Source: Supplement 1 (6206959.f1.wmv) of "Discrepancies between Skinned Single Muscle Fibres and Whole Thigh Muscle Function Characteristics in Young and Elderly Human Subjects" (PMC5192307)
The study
The authors take needle biopsies of the vastus lateralis thigh muscle from young and older men and women, chemically skin single fibres, and measure their force and shortening velocity, alongside strength tests of the whole thigh.

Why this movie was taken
It illustrates the single-fibre test. One human fibre is mounted between a force transducer and a motor lever arm, and the bath is switched between a relaxation solution (no added calcium, with EGTA) and an activation solution (high calcium, pCa 4.0). The protocol also includes imposed length changes; which of its steps are shown is not stated. Tests were run at 15.3 °C, with sarcomere length set to 2.6–2.7 µm in relaxation solution. No fluorescent marker; transmitted-light microscope image. The movie appears to be filmed by a camera pointed at the computer monitor, so framing and brightness can shift and software windows are visible. Scale bar on screen 5.0 µm. Donor, fibre type and frame timing are not given; a software timer is partly visible in some frames.

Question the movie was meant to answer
Does the appearance of the fibre change when the bathing solution is changed, and if so how?

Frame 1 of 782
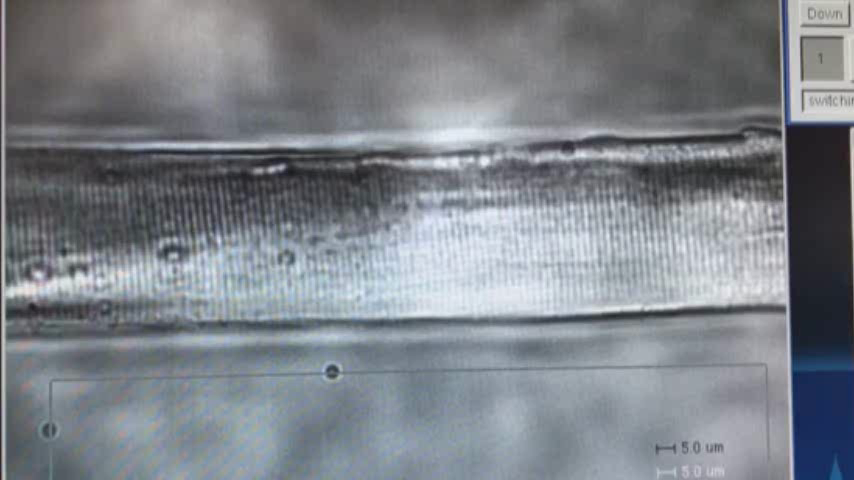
The fibre is probably resting in relaxation solution, its sarcomeres aligned and its myosin largely detached from actin. It is one human vastus lateralis cell, held between a force transducer and a motor lever outside this view. Chemical skinning has made its membrane permeable, so the bath, rather than nerve signals and the sarcoplasmic reticulum, sets the calcium around the myofibrils. Each myofibril is a chain of sarcomeres, in which thick myosin filaments overlap thin actin filaments. With EGTA holding calcium very low, troponin and tropomyosin block most myosin binding. At pCa 4.0, calcium on troponin C should shift tropomyosin, letting ATP-driven cross-bridges pull. Because the ends are held, activation should mainly raise force, though sarcomeres may shorten locally by stretching weaker regions or the attachments.

The evidence for rest is the fine, nearly straight cross-striations, in register across many myofibrils, and the smooth, fairly parallel fibre edges. Their spacing is about 2.0 µm against the on-screen bar, shorter than the set 2.6–2.7 µm; either the bar is not exact or these sarcomeres are shorter than planned, so relative changes will be safer than absolute lengths. Striations fade centrally where the image is overexposed, so that is not evidence of disorder. Small round bodies on or in the fibre may be lipid droplets or bubbles. The controls show bath position 1 selected and a cropped "switchin…" message, so a bath change is about to start. No force trace is visible, so relaxation remains an inference; later changes in striation order will test it.

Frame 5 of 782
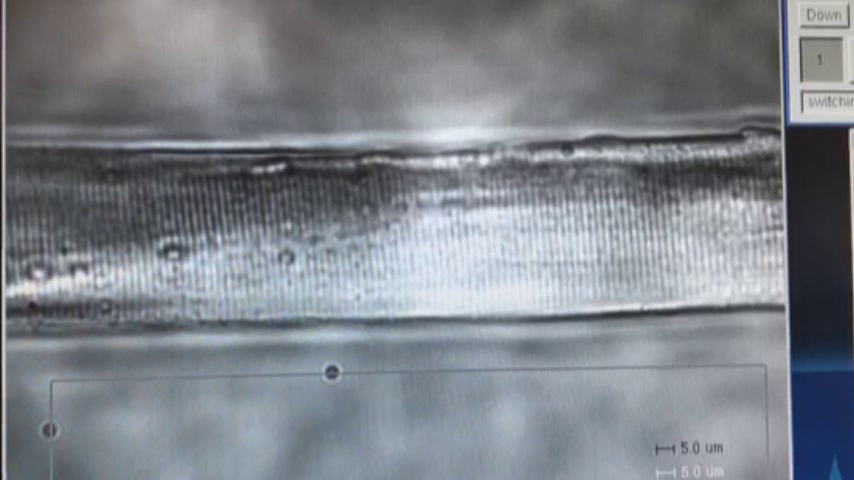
The fibre did not visibly change over these few frames: its sarcomeres keep the same spacing and register, its edges keep their outline, and the small round bodies hold their places relative to the striations. Any slight displacement is shared by the software window, so the camera moved rather than the fibre.

This steadiness fits a cell still in relaxation solution, with few force-producing cross-bridges and titin probably carrying most of the small resting tension. It does not prove relaxation, because a fibre held at fixed length could also look still while producing steady, evenly distributed force. The interval is also probably only a fraction of a second, too short to exclude slow change. What it does provide is a stable baseline: neither sarcomere shortening nor an imposed length step is evident here.

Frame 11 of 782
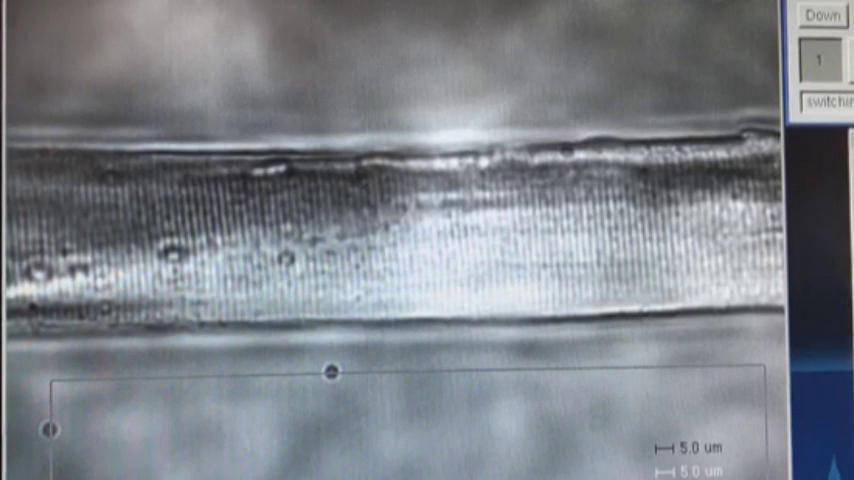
The fibre still shows no change. Its sarcomeres keep their spacing and register, its edges stay parallel and the round bodies stay fixed among the striations. The slight shift moves the software window as well, so it is camera movement, not shortening.

The steadiness extends to the places where activation might show first. Near one end of the visible segment, the striations are more granular and less distinct, and an edge fold sits beside them, but neither spreads nor sharpens. That patch is therefore a standing feature, probably myofibrils slightly out of register or out of focus, rather than sarcomeres being pulled unevenly by cross-bridges. If calcium were switching on the thin filaments now, stronger stretches would probably shorten at the expense of weaker ones, and nothing of that kind is visible. Continued relaxation remains the simplest reading, though steady, uniform force at fixed length cannot be excluded without a force record.

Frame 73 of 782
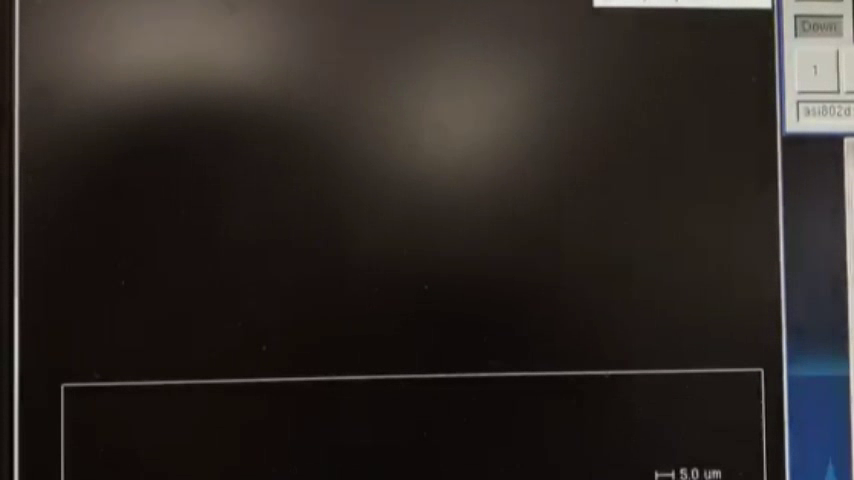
The fibre is being moved between bathing solutions, so its contractile state can't be read here. It stayed still and striated for a few frames more, then dropped out of focus within about two frames, at roughly 0.6 s, just as position 1 was released on the controls and their message changed from "switchin…" to "moving". "Down" is selected soon after. Since then the field has swung between bright and nearly black four times, with blurred dark bands crossing between. That is too abrupt and complete for contraction or fibre damage. It fits a bath plate being lowered and slid sideways, its chamber walls cutting off the light in turn.

During a transfer, the fibre would probably keep a thin film of the old solution, with EGTA still between its myofibrils. If the next bath is pCa 4.0, calcium must diffuse inward and overcome that leftover EGTA before troponin C fills throughout the cell, so the fibre's surface should activate before its core. The new solution cannot be identified yet. Striation spacing and register, once back in view, will provide the test.

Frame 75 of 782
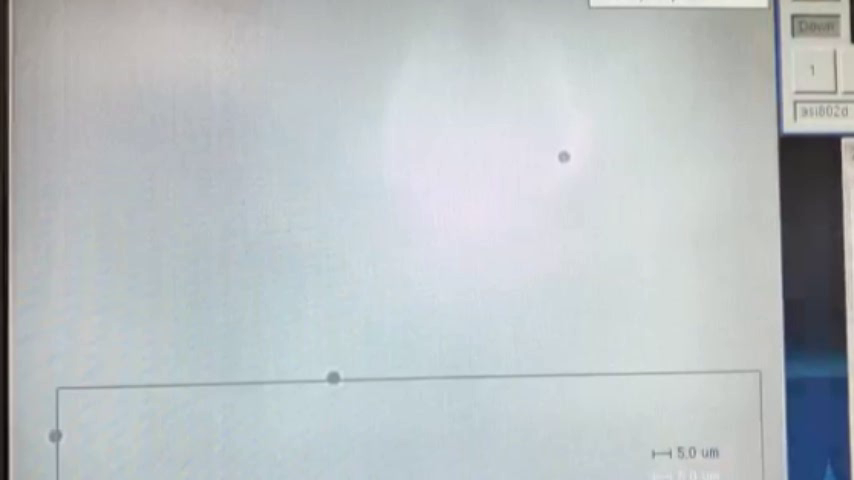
The fibre is probably still in transit between baths, and its cross-bridge state remains unreadable. Light has returned across the field within two frames, yet no fibre edges or striations have come back. This supports the earlier reading that a moving plate was blocking the light. No chamber wall blocks the light at this moment, but the fibre is probably held out of the focal plane, so its absence says nothing about sarcomere order.

Even if the fibre has just touched a high-calcium solution, two frames, under a tenth of a second, are probably too few for full activation, because calcium must diffuse in and overcome the leftover EGTA. Other skinned-fibre protocols place the fibre first in a pre-activating bath with weaker calcium buffering for this kind of transfer [PMC11832184].

Three sharp round spots remain without any fibre in focus, so they are probably dirt on the optics. They sit where they sat beside the measuring box and on the fibre's upper edge at the start, and are distinct from the round bodies inside the cell.

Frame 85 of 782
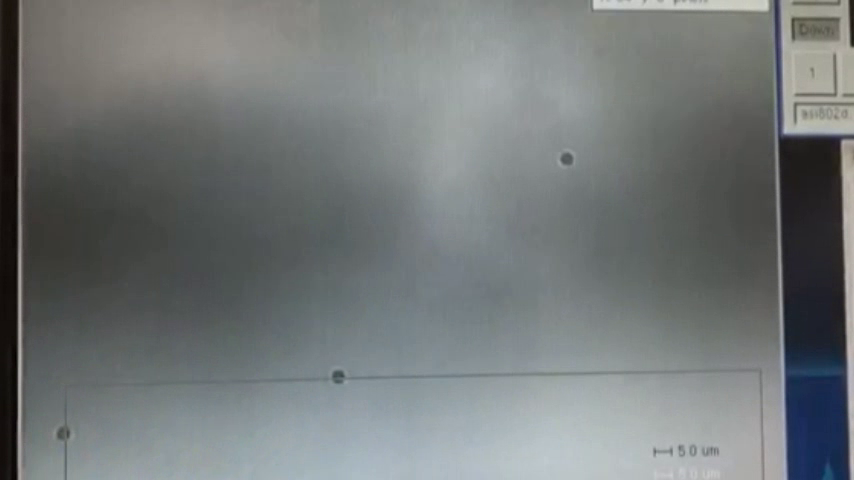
The fibre is probably still being transferred or settling into the next bath, and its cross-bridge state remains unreadable. A broad, blurred dark band moves in from one side of the field and spreads across the middle within about ten frames, bordered for a time by a curved bright patch that then fades. This could be the shadow of the fibre far out of focus, or light bent by a liquid surface or the chamber edge. Without striations or fibre edges, I can't separate these, and the darkening is not evidence of contraction.

If the fibre has entered pCa 4.0, calcium could already be reaching troponin C in its outer myofibrils, but nothing here shows it. The three spots stay sharp and fixed relative to the measuring box while everything behind them changes, which strengthens the case that they lie in the optics, not in the cell.

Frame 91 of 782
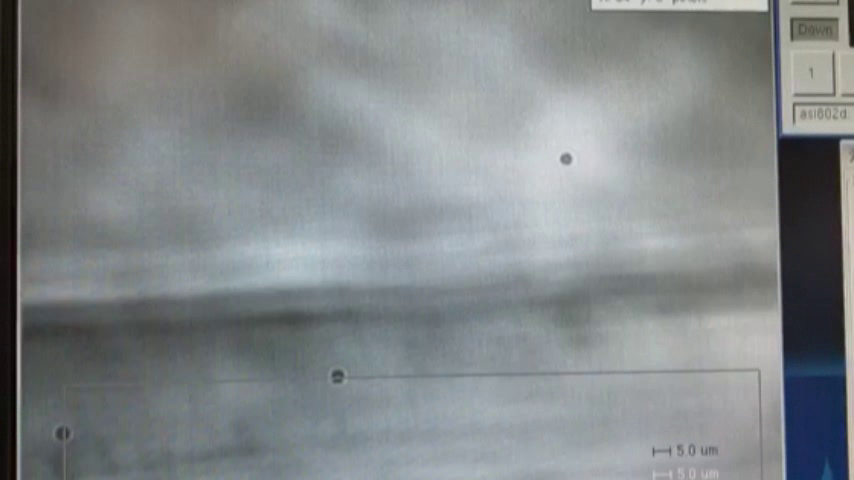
The fibre is probably returning to the focal plane in its next bath, although its cross-bridge state still can't be read. The broad dark shadow gains a distinct border and then narrows, within about six frames, into a thin line with faint streaks running alongside it. That progression is what a fibre edge and lengthwise myofibrils would give as they approach focus, so the earlier dark band was more likely the fibre's shadow than a liquid surface or the chamber edge.

No cross-striations have reappeared. Activation could blur them by pulling sarcomeres out of register, but the edge itself is still soft, so defocus explains their absence more simply. The narrowing of the band is likewise focusing, not a thinning or contracting cell.

If this bath is pCa 4.0, calcium is probably now displacing the leftover EGTA from the outer myofibrils inward. A sharp edge without orderly striations would be the first real hint of activation.

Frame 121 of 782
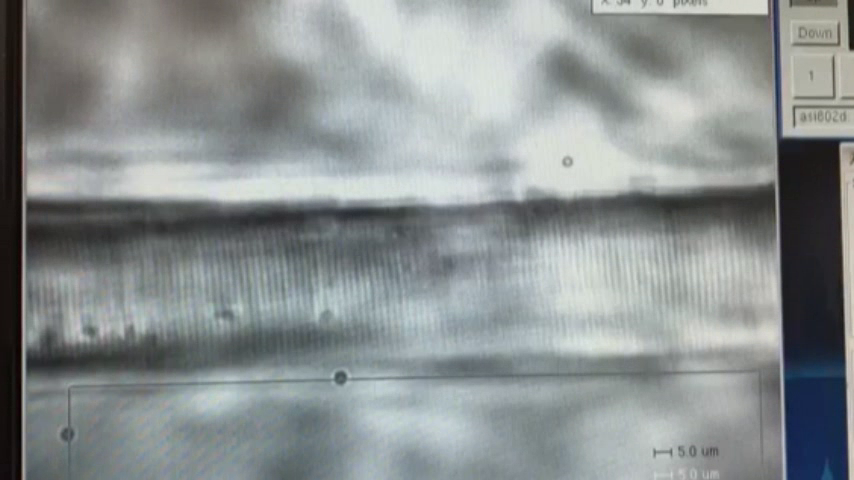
The fibre has come back into view in its bath with its sarcomeres still aligned, so nothing yet shows that it has activated. The controls now show "Up", with position 1 no longer selected, so the cell is in a different bath from the first. Cross-striations have returned at roughly the resting spacing, about 2.0 µm by the scale bar, and in the latest views they run almost straight across much of the cell. Strong, uneven cross-bridge pull would probably skew or blur them. The fibre could still be relaxed, waiting for calcium to overcome its EGTA, or producing evenly shared force at fixed length; which solution this is remains unidentified.

The fibre drifts about 8 µm sideways as it settles. Then, within two frames, the striations become more continuous, the edges soften and the round bodies fade without moving along the fibre. That is a focus change to a deeper or shallower layer of myofibrils, not contraction.

These bodies vanished and returned with the fibre, so they belong to the cell or its surface, unlike the three fixed spots.

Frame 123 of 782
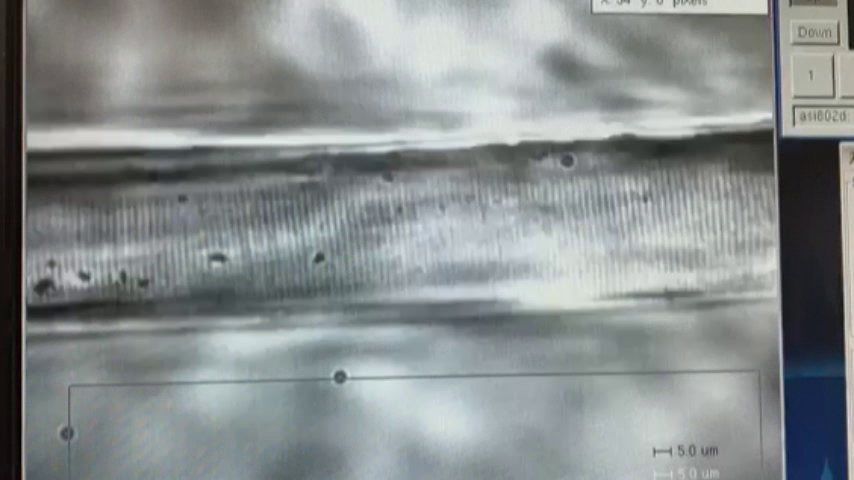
The fibre moves bodily across the field with no measurable sarcomere shortening, so this is not visible evidence of cross-bridge activation. Within two frames it shifts about 16 µm sideways, and only one or two sarcomere lengths along its axis, while the measuring box stays put. The round bodies travel with it and keep the same separations over tens of micrometres, its width is essentially unchanged, and striation spacing is still about 2.0 µm.

The shift probably comes from bath, stage or mount movement, or from flow in the new solution. Rising force straightening a slightly bowed fibre could also move it sideways without shortening these sarcomeres, so activation isn't excluded.

Bodies and edges sharpen again and striations look patchier, which fits a return to the earlier focal layer and supports the focus change I proposed at frame 121.

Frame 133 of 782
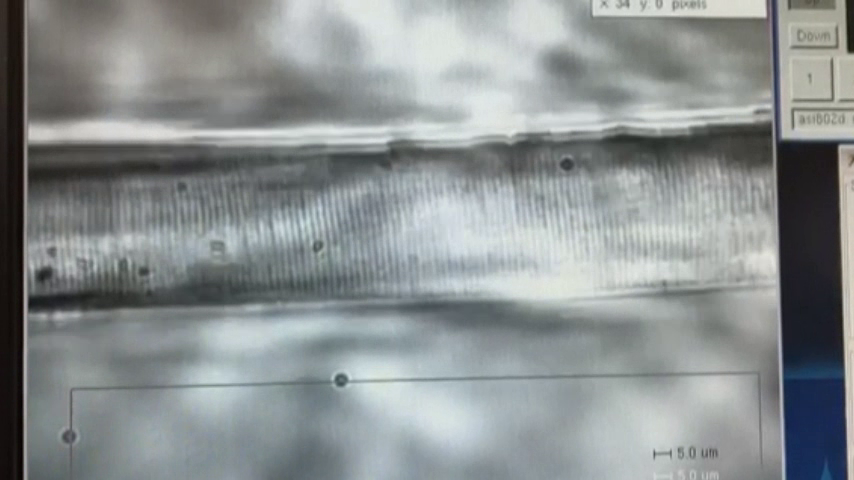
The fibre keeps its sarcomeres near resting length while it shifts and changes depth, so it shows no measurable shortening. Bodies in the cell hold their spacing along it and the striations stay about 2.0 µm apart. The cell creeps about 4 µm sideways relative to the measuring box, partly early and mostly in the last two frames.

That last step coincides with a focus change: some bodies turn from dark to pale-centred while neighbours stay dark, so they probably sit at different depths. The striations become more continuous and lean slightly, and the lower edge sharpens, making the cell look narrower. Because sideways and focal shifts coincide, the fibre itself is probably moving in the bath, through settling flow, mount movement or force straightening a slight bow. The lean could be an early sign of uneven cross-bridge pull, but a tilted focal section explains it as well.

One round spot near the upper edge stays with the box, not the fibre, so it belongs to the optics.

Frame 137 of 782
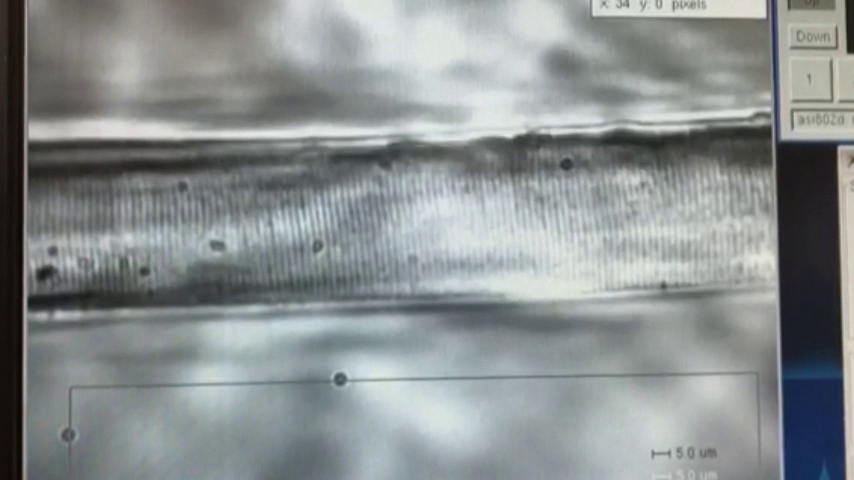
The fibre has almost stopped moving, and its sarcomeres hold their length and alignment, so there is still no visible sign that cross-bridges are shortening it. Bodies along the cell keep the same separations, the striations stay about 2.0 µm apart, and the sideways creep has fallen to well under a micrometre relative to the measuring box.

What changes is mainly depth. One body that had turned pale-centred becomes dark again within two frames while its neighbours stay put, and the upper edge loses part of its doubled outline. That quick reversal supports a focal change, probably from the fibre bobbing slightly or the focus being adjusted, rather than any change in the body itself.

The slight lean of the striations persists but does not grow or spread, which weakens it as an early sign of uneven pull. The fibre may be relaxed or producing steady, evenly shared force; without a force record, this appearance cannot separate the two.

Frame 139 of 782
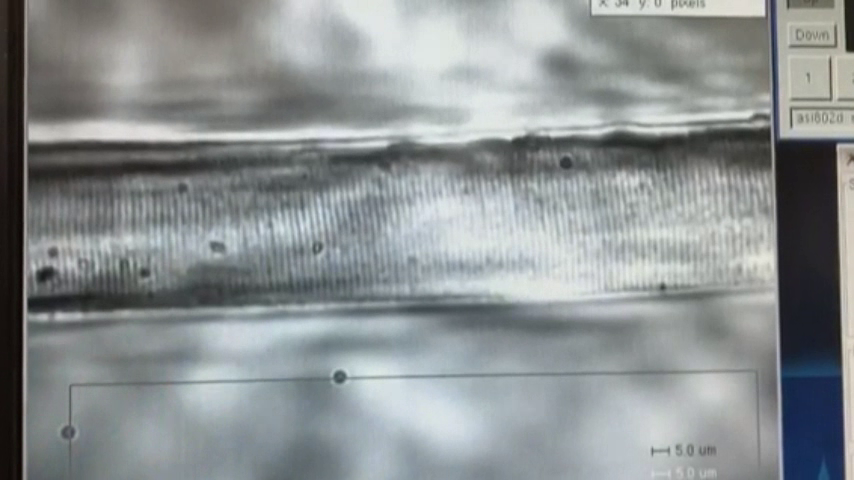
The fibre's sarcomeres keep their length over these two frames, so cross-bridges are causing no visible shortening in this segment. Two bodies about 30 µm apart along the cell, spanning roughly 15 sarcomeres, keep their separation to within about 1%. The bodies also show no clear slide along the axis, which argues against a length step passing through this segment, although a step taken up at the attachments could be missed.

The cell creeps about a micrometre sideways relative to the measuring box, while the spot near its upper edge again follows the box. A few small granules and striations sharpen slightly, consistent with a small change in depth. Settling in the bath or mount movement probably explains both. The striations' lean is unchanged, so there is still no sign of spreading uneven pull, and relaxation or steady, evenly shared force remain possible.

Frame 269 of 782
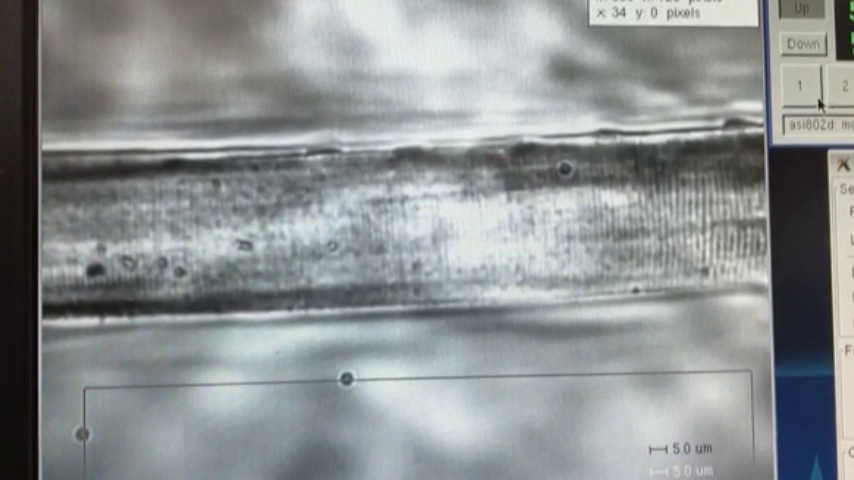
The fibre has activated, as far as its appearance can show: its cross-bridges have shortened this segment by about 9% and pulled its sarcomeres out of register. Shortening begins about 2 s after the bath timer started, shortly after the previous view, and runs on at roughly 2% per second with no plateau yet. Bodies near opposite ends of the view have both moved inward relative to the measuring box, and closer pairs between them have converged by a similar fraction, so this is shortening rather than drift. The striations themselves have drawn closer by 9–10% along most of the cell, from about 2.0 to 1.8 µm by the screen bar, fading to granules as they do so. The held ends have probably yielded at the attachments or in stretches outside view.

Bodies and edges stay fairly sharp, apart from a brief loss of focus partway, so defocus alone does not explain the lost striations. Toward one end they stay crisp and keep their resting spacing, so these sarcomeres have not shortened while their neighbours have. An imposed release could also shorten sarcomeres, but it would be quicker, and the straight edges show no slack.

The timer reads 5 s with a label cropped to its first letter, apparently a "p", which would fit a pCa solution. No force record is visible.

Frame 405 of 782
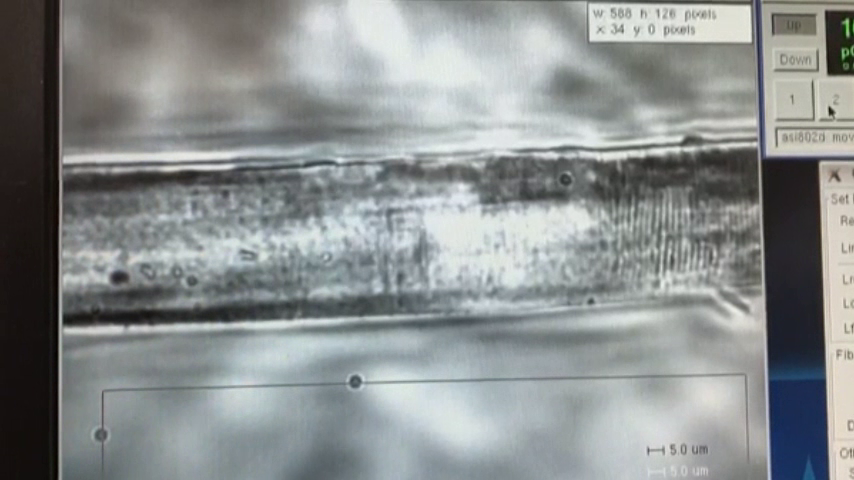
The fibre is still contracting: its cross-bridges have shortened this segment by roughly another 10% since the last view, at about 2% per second and without a pause, even in the last ten frames. Bodies toward opposite ends have moved closer relative to the measuring box, with a similar fractional shortening in both halves, and a surface fold has been drawn into view. The timer now reads 10 s and the bath label begins "pC", presumably pCa, so this is most likely a calcium solution, though its value is cropped.

If the sarcomeres began at the protocol's 2.6–2.7 µm, their average should now be about 2.1 µm; by the screen bar it would be nearer 1.6–1.7 µm. Either way thin filaments from opposite sides overlap in human muscle, so force per cross-bridge array probably falls somewhat.

For shortening to continue between held ends, the attachments or unseen regions are probably still yielding. An imposed release could add to it, but the edges show no slack. Most striations are now lost to granules, and a few dark bands have formed crosswise near the middle, probably where small groups of sarcomeres have shortened more than the rest. One patch near the fold stays crisp in laterally offset bundles at close to resting spacing, so sarcomere order and length survive locally.

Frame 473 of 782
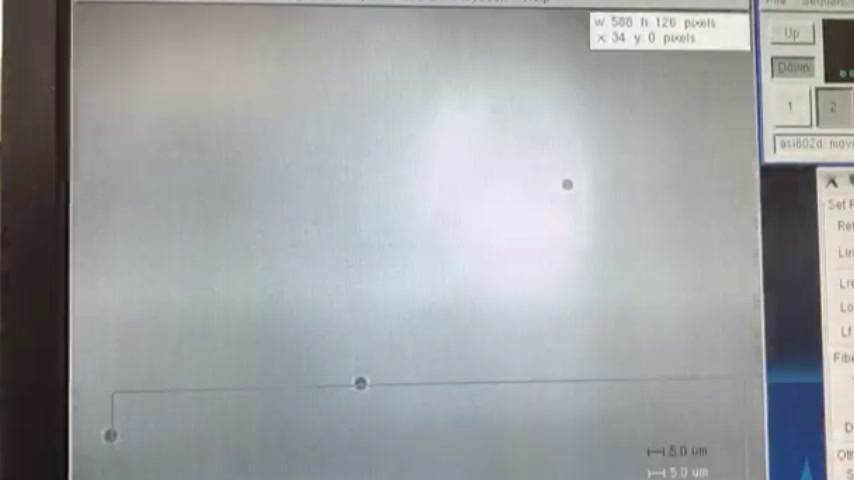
The fibre went on shortening by about another 2% until, with the timer at 11 s and the bath label still "pC…", position 2 was clicked and the cell was carried off, so its contraction can no longer be followed. It was last seen about 20% shorter than at rest. All cell detail then vanishes into black and the timer and label blank out. The field brightens, darkens again as a blurred band and a chamber wall cross, and ends evenly lit with no edge or striation. This repeats the first exchange, and the controls now show "Down" and position 2 selected. The round spot that lay over the fibre's upper part remains with the other two fixed spots, so all three belong to the optics.

Any calcium-rich film the fibre carries could keep cross-bridges cycling during transfer while ATP lasts. If the next bath is low in calcium, which isn't established, calcium should leave troponin C and tropomyosin should block myosin again. The bodies should then separate and the striations realign. At such short lengths, though, titin supplies little pull, so re-lengthening would depend largely on recoil of stretched regions or attachments. Lasting shortening, or a slack, bowed fibre, would suggest those had slipped.

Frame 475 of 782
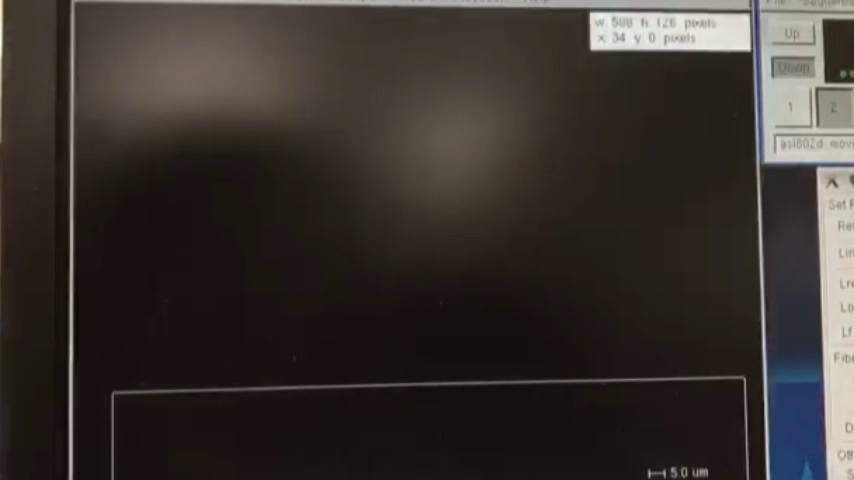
The fibre is probably still in transit, and whether its cross-bridges are cycling or detaching can't be read. Within two frames the evenly lit field drops to near black with only soft, blurred glows, while the software window keeps its brightness and still shows "Down" and position 2. The transmitted light has therefore been blocked again, probably by a chamber wall or plate edge. This is not a response of the cell. The three spots in the optics disappear too, as expected for shadows that need light behind them.

If the fibre still carries a film of pCa 4.0 solution, troponin C probably remains largely calcium-bound and the sarcomeres short. Even contact with relaxation solution would probably not relax the cell in two frames, because EGTA must first diffuse in and bind the calcium. The bright field at frame 473 was therefore a gap in the transfer, not its end.

